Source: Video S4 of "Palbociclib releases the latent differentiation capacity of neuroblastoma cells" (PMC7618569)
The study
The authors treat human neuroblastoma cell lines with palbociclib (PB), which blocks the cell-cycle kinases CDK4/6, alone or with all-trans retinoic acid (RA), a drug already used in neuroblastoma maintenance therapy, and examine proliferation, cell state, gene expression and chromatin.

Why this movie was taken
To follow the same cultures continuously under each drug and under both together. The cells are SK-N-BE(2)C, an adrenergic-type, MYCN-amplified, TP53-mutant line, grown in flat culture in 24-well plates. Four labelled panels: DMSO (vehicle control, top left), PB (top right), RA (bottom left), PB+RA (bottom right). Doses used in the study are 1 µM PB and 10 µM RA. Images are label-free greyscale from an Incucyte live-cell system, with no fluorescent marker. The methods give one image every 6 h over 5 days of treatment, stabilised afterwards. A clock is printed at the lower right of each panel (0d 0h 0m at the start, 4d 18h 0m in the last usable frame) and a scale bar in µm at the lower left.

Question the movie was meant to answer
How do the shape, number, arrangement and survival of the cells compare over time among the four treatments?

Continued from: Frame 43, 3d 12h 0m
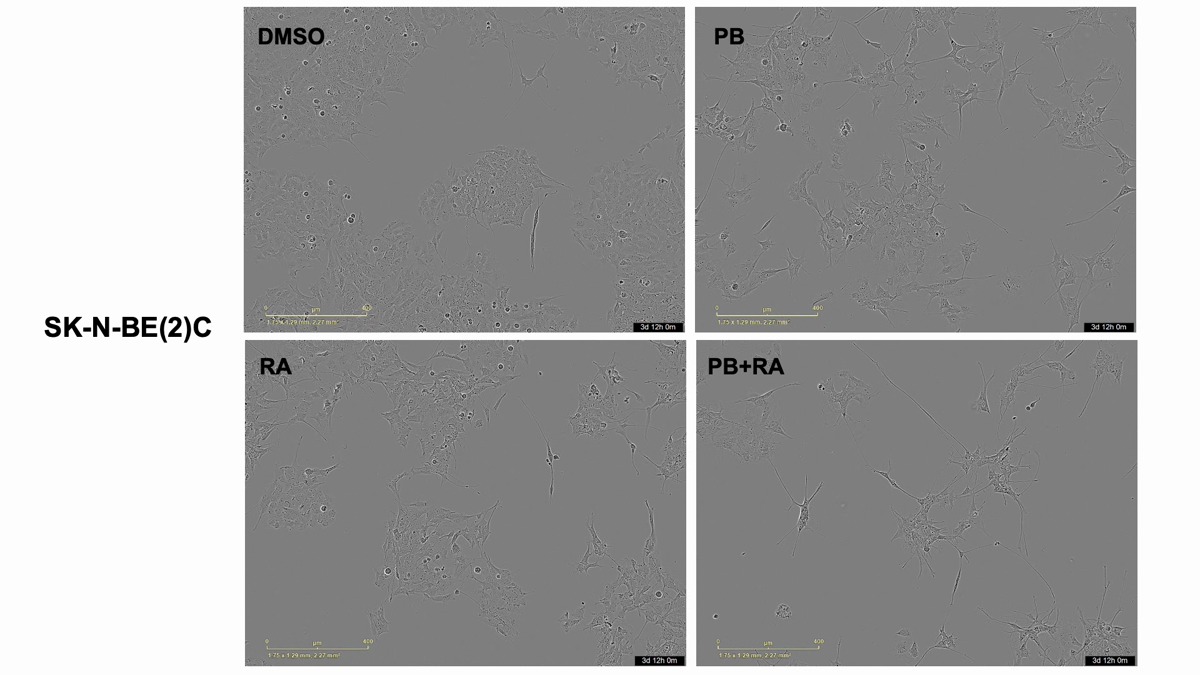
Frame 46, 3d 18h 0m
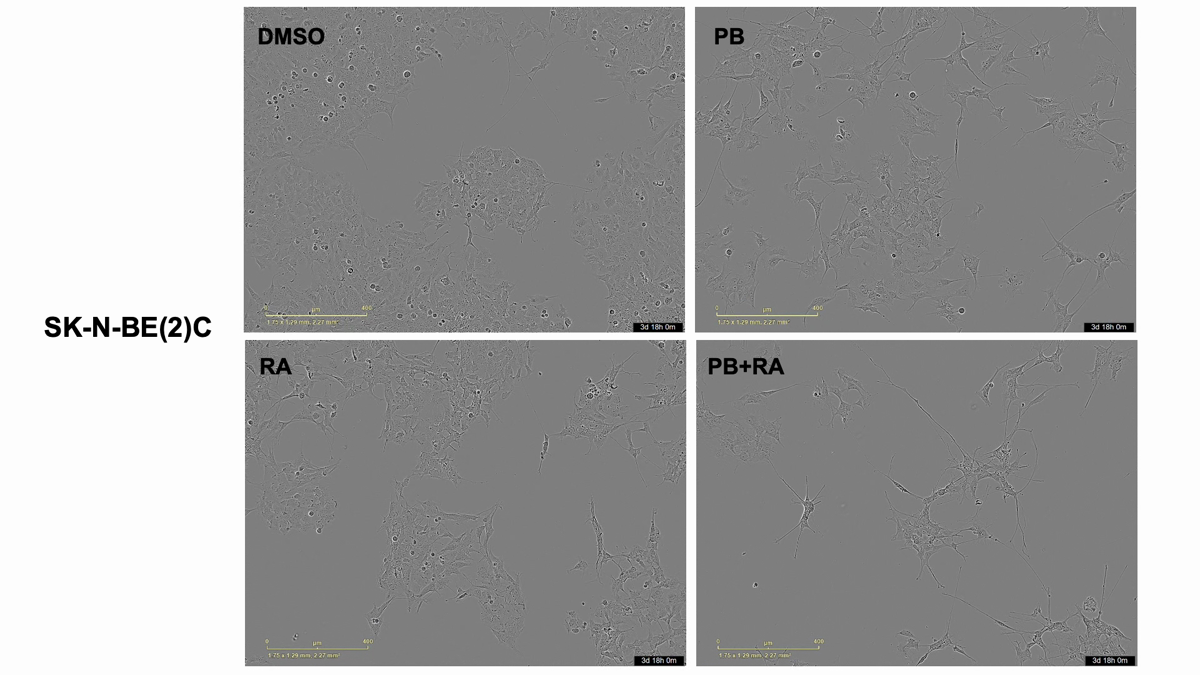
Combined-drug cells hold their contracted state while trading contacts. In PB+RA, the compact, elongated body keeps its size, its fine radial processes and its tie to the flat upper-left island over 6 h, so its contraction is maintained by living, attached cells and is neither collapse nor death. The central island and its upper-right neighbour now form a thicker, arched chain, and the neighbour keeps long, straight processes over bare substrate and connects to cells above it. Elsewhere links are lost: the narrow group beside the central island loses its clear connection to the upper-left clump, and the spindle below the island has gone, by crawling or detachment. Granular rounded clumps that appear away from any island for a single image are probably floating aggregates, so some cell loss cannot be excluded.

DMSO cells enter another round of rounding: round cells crowd the upper-left sheet and increase in the central island, probably largely mitotic. The free spindle is gone from its place, and a branched cell now reaches below the island toward the lower sheet.

In RA, round cells cluster in the upper-right island while a neighbouring group narrows into a long strand and the lone spindle shortens. PB cells remain loosely spread, but scattered round cells, two at lower right, again suggest an incomplete block or some death.

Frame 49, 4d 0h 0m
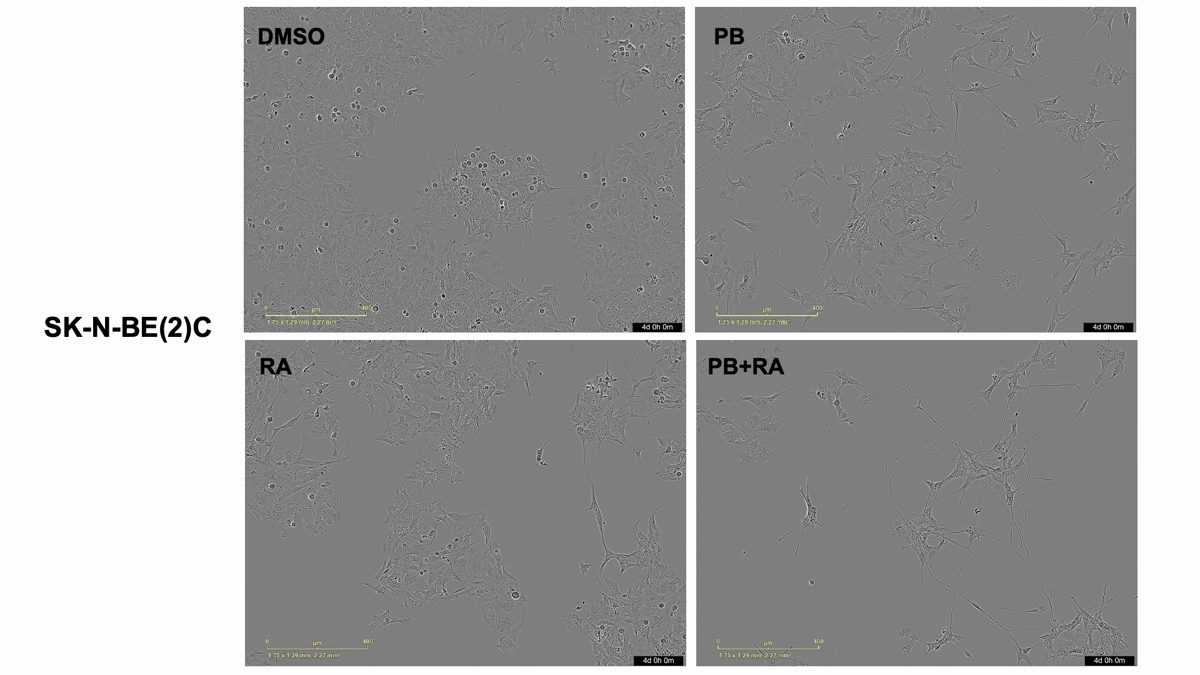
DMSO cells in the central island round up in far larger numbers, about three times as many as 6 h earlier, while round cells stay about as common in the upper-left sheet. This island also bore more round cells near 2d 12h and 3d 6h and re-spread each time, so related cells may be cycling in loose synchrony, though sampling cannot prove an 18 h cycle. The lower sheet advances toward the island, closing free substrate.

PB+RA cells again trade contacts without obvious expansion: the arched chain thins to a few cells and fine processes as the upper-right group gathers inward, still linked to cells above it, while the compact star narrows. The long extension toward the lower-right group persists, a new chain with a spindle cell runs from below the central island toward that side, and the lower-right group fans out several processes. Contraction and outgrowth therefore run together. In the upper-left clump a refractile pair has sat at the edge since 2d 12h, far too long for one mitosis, so it is probably arrested or dead; a second round body beside it is new.

RA cells form a branched bridge reaching toward the upper-right island, whose round cluster persists across 6 h, so repeated mitoses or death are both possible. In PB, elongated cells replace the two round bodies at lower right, favouring re-spreading over death.

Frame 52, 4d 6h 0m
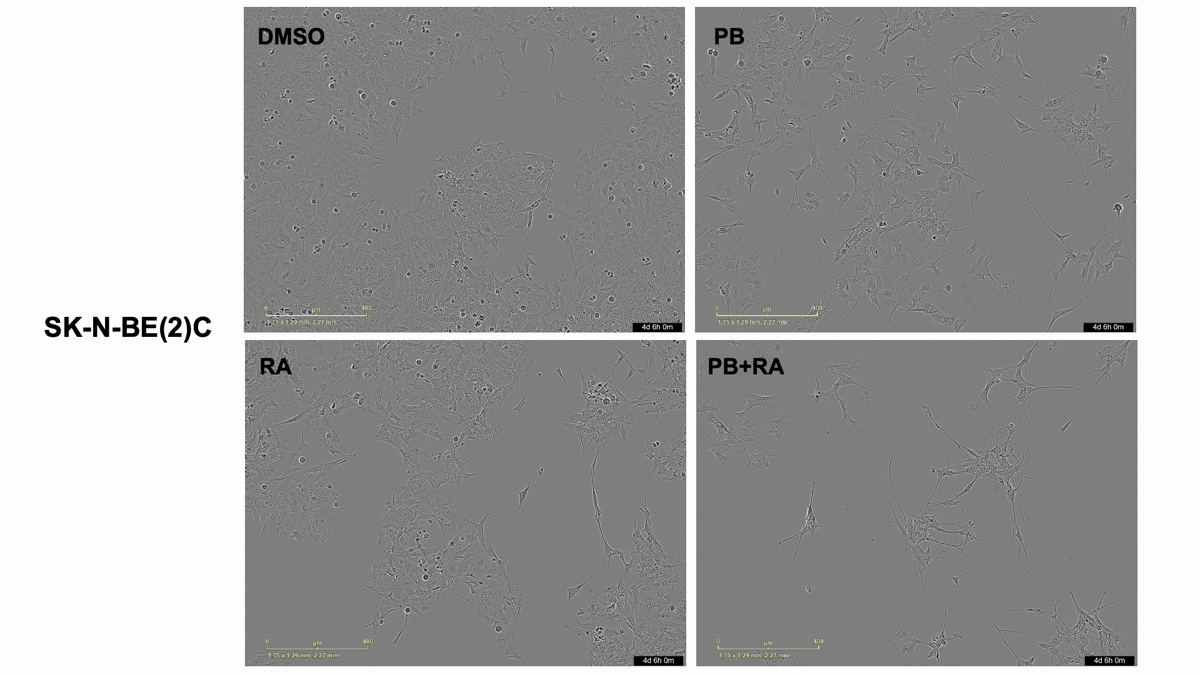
DMSO cells complete the wave of division in the central island: most of its round cells, about two in three, have re-spread within 6 h into a broader, flatter sheet. Death on that scale should have left gaps and debris, so this is strong support for mitosis. The enlarged island now joins the lower sheet as cells fill much of the gap between them.

PB+RA cells keep remodelling with few round cells. The upper-right group pulls into a denser star with thick, straight arms, held to the cells above and to the central island by thinner processes. The long extension toward the lower-right group fades to a faint line near its origin, while the newer branched chain from below the central island still reaches that side, so individual links weaken as others take over. Process-bearing, elongated cells occupy the upper-left clump, where the newer round body has re-spread; the old refractile pair remains, which suggests at least one arrested or dead remnant.

RA cells lose the bridge's branched form, leaving a long strand that reaches the lower-right island. The round cluster above persists over 12 h, so repeated mitoses, arrest or death remain possible. PB cells stay loosely spread, as spindles, branched cells and flat patches; a large round body at the right edge could be mitotic or dying.

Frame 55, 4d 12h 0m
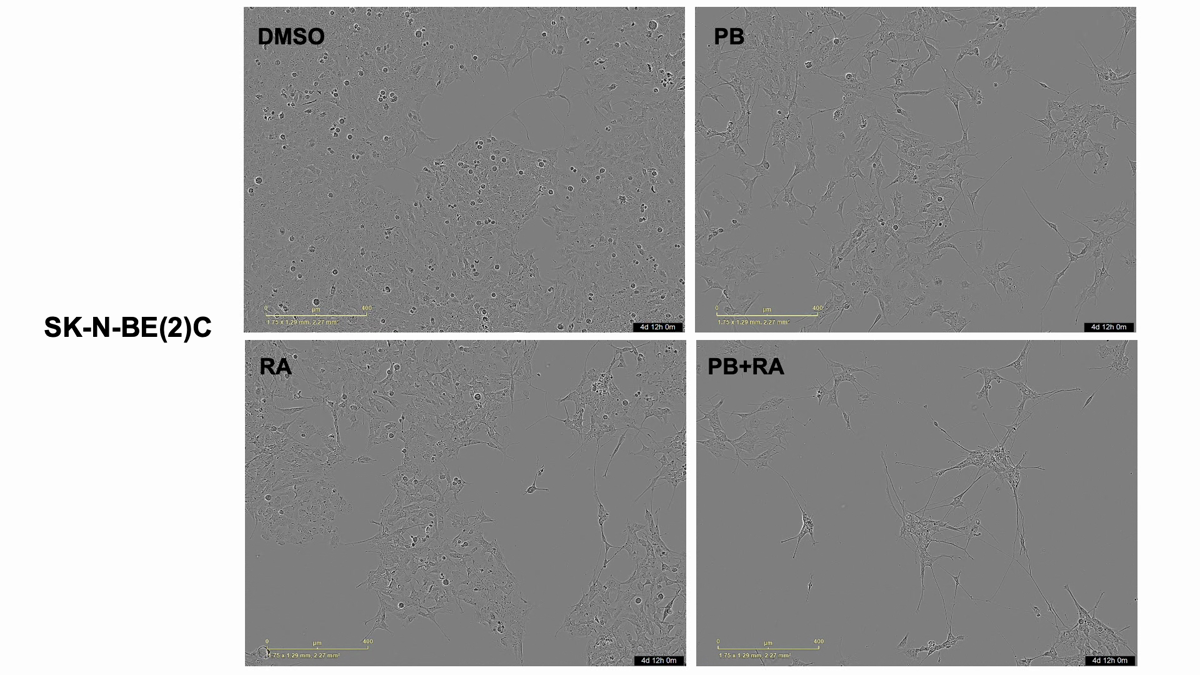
DMSO cells keep dividing even as free substrate runs out. Many round up again across the central island, only 12 h after its last large wave, and pairs appear throughout the surrounding sheet. That interval weakens my idea of a roughly 18 h rhythm: different subsets of cells are probably entering mitosis in overlapping waves. Spreading cells have closed most of the gap between the island and its neighbours.

PB+RA cells rebuild a long-range contact with little rounding: the upper-right star draws in its body while one arm lengthens into a thin process reaching the lower-right group, and the small left group compacts. Outgrowth again accompanies contraction, without visible expansion.

In RA, the upper-right round cluster is now smaller and granular after 18 h while cells around it spread, which favours local death over repeated mitosis. A thin branched process also reaches that island from the neighbouring sheet. PB cells still spread slowly, as a loose mixture of spindles, branched cells and flat patches over nearly half the field; the large round body at the right edge has gone, through re-spreading or detachment.

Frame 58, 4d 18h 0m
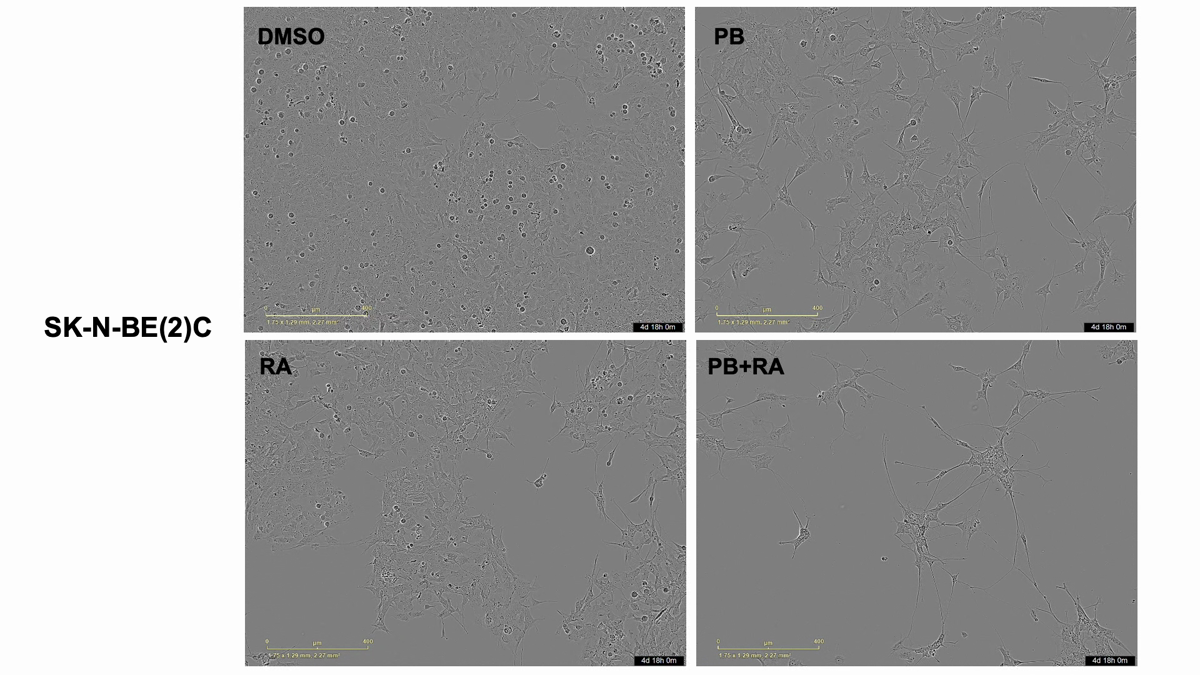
DMSO cells end the movie still dividing in a nearly continuous sheet, covering about 90% of the field, so contact with neighbours has not visibly stopped their cycle. They fill the notches beside the central island and shrink the remaining upper gap, while many round up in the island and upper sheet, probably mostly in mitosis.

RA cells also keep expanding, to about 60% of the field, and round cells now scatter through the upper-right island where the granular cluster was, so division may continue beside the suspected local death. Their long strand breaks up into separate spindles: retinoid-induced elongation is neither stable nor sufficient for arrest.

PB cells cover about half the field as spindles, branched cells and flat patches, with few round cells, as a strong G1 block predicts.

PB+RA cells show the least expansion, still about 21% of the field as at 2d 12h. The central group condenses and gains another long, thin link to the group below, while the upper-right star keeps its contact with the lower-right group through a spindle cell lying along the arm. Condensing bodies hide cell number, so a flat area is not a count, but it fits neurite-like outgrowth under tension with little proliferation; neuronal identity remains unproven.

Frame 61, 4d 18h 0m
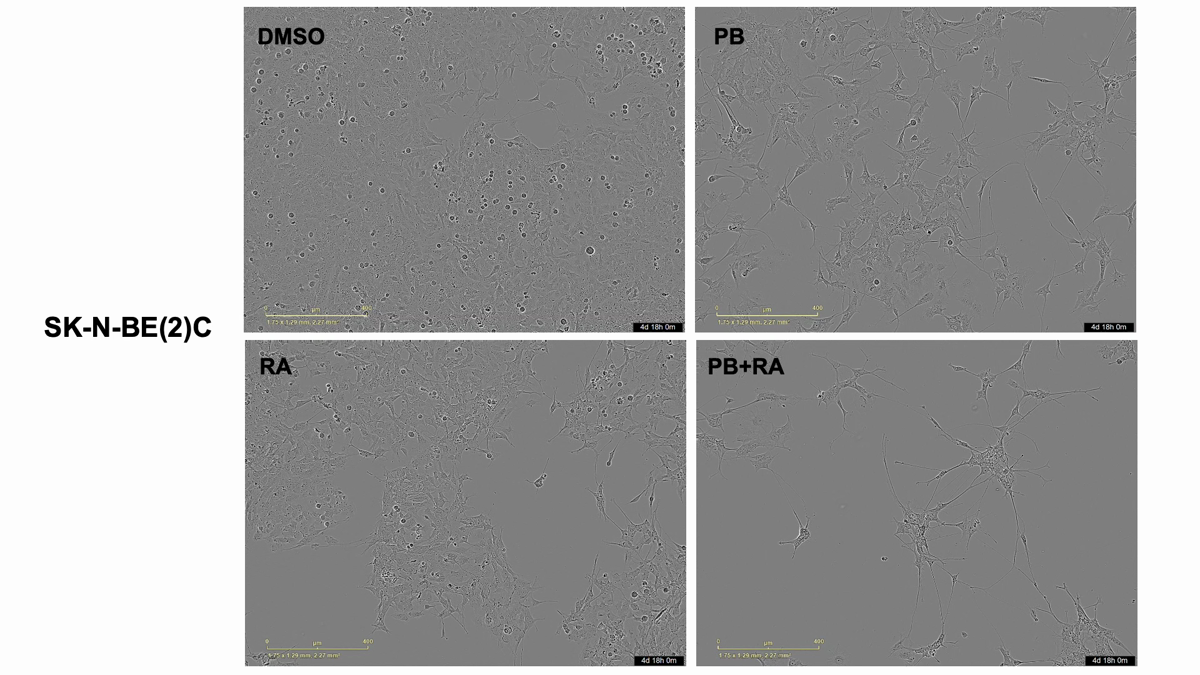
The cells show no new behaviour here: the clock still reads 4d 18h 0m and every round cell and process is where it was, so this is the same time point repeated and says nothing about whether the cultures have stabilised.

As an endpoint, DMSO cells form a nearly continuous sheet still studded with round, probably mostly mitotic cells. RA cells form dense but gapped islands, so retinoic acid alone has not closed the cycle. PB cells are looser and more spindle-shaped, with few round cells, as a strong but incomplete G1 block predicts. PB+RA cells remain as small groups joined by long processes, with little sign of widespread death. CDK4/6 inhibition therefore probably limits division while retinoid signalling adds outgrowth, though lasting arrest and neuronal identity would need cell-cycle and differentiation markers.

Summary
SK-N-BE(2)C cells divide until a drug closes the cycle or changes their state. Known biology predicts that palbociclib keeps RB active and holds cells in G1, while retinoic acid acts through RAR/RXR to push differentiation. At 0h, all cultures are small, flat islands covering 8–11% of the field. By 1d 12h every culture has about doubled its area, but DMSO and RA cells keep rounding and re-spreading, probably through mitosis, while both palbociclib cultures become quieter. By 2d 12h, PB cells elongate, send processes between islands and loosen; RA cells taper while still dividing; PB+RA cells join groups through processes up to about 550 µm long and stop gaining area. Some links last: one bridge holds from 2d 6h to 3d 6h, after which the joined group appears drawn in. Others weaken or are replaced. DMSO islands merge between 3d 6h and 4d 6h, and form a nearly continuous sheet by 4d 18h. At that point RA cells form dense, gapped islands, PB cells a loose mixture of spindle-shaped, branched and flat cells, and PB+RA cells condensed, process-linked groups with much bare substrate.

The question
The movie answers this clearly for shape and arrangement, and partly for number and survival. From 0h to 4d 18h, covered area rises from about 8 to 90% in DMSO, 8 to 62% in RA, 11 to 50% in PB and 8 to 21% in PB+RA, where it is flat after 2d 12h, partly because groups condense. Refractile round cells at the end number roughly 95, 30, 13 and 1, so rounding stays low under palbociclib, with the G1 block apparently incomplete in PB alone. PB alone produces dispersed spindle-shaped and branched cells with long processes, as it also does in the study's separate two-panel movie of this line. RA alone gives transient tapering without stopping division. PB+RA gives the longest processes and condensed clusters (2d 12h, 4d 6h, 4d 18h). Widespread death is not evident, in line with later work on this line, which reports RB hypo-phosphorylation, raised βIII-tubulin and little death under CDK4/6 inhibitors (PMC12553970). Here there is no death marker, some cells disappear, and round cells are ambiguous. One field per treatment, with area rather than nuclear counts, cannot establish synergy, lasting arrest or neuronal identity.

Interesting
1. DMSO cells in the central island round up together near 2d 12h, 3d 6h, 4d 0h and 4d 12h, re-spreading between the first waves; by 4d 18h the rounding no longer subsides. Related cells may stay loosely synchronised and then drift apart. Confidence is moderate for mitosis and low for synchrony. FUCCI reporters, lineage tracking and imaging every 10 minutes would test it.

2. PB+RA groups condense as straight processes extend. A bridge that held for over a day vanished by 3d 12h together with the group at its far end, leaving a denser body, while other links thin or are replaced within 6–12 h. Neurite-like outgrowth may be coupled to actomyosin tension that hauls groups together, as in ganglion-like clustering. Confidence is high for the remodelling and low for the mechanism. Laser cutting, blebbistatin and βIII-tubulin staining would test it; a density-matched culture would check whether sparseness alone permits outgrowth.

3. A PB+RA group near the upper-left edge stays comparatively flat (2d 12h to 4d 18h) while other groups become star-shaped, although its edge cells elongate and one keeps a long process on a neighbouring star. It may be a less responsive or substrate-adherent subclone, or reflect local adhesion. Confidence is low to moderate. Replicate fields, barcoding, and PHOX2B, RB-phosphorylation and mesenchymal-marker staining would test it.

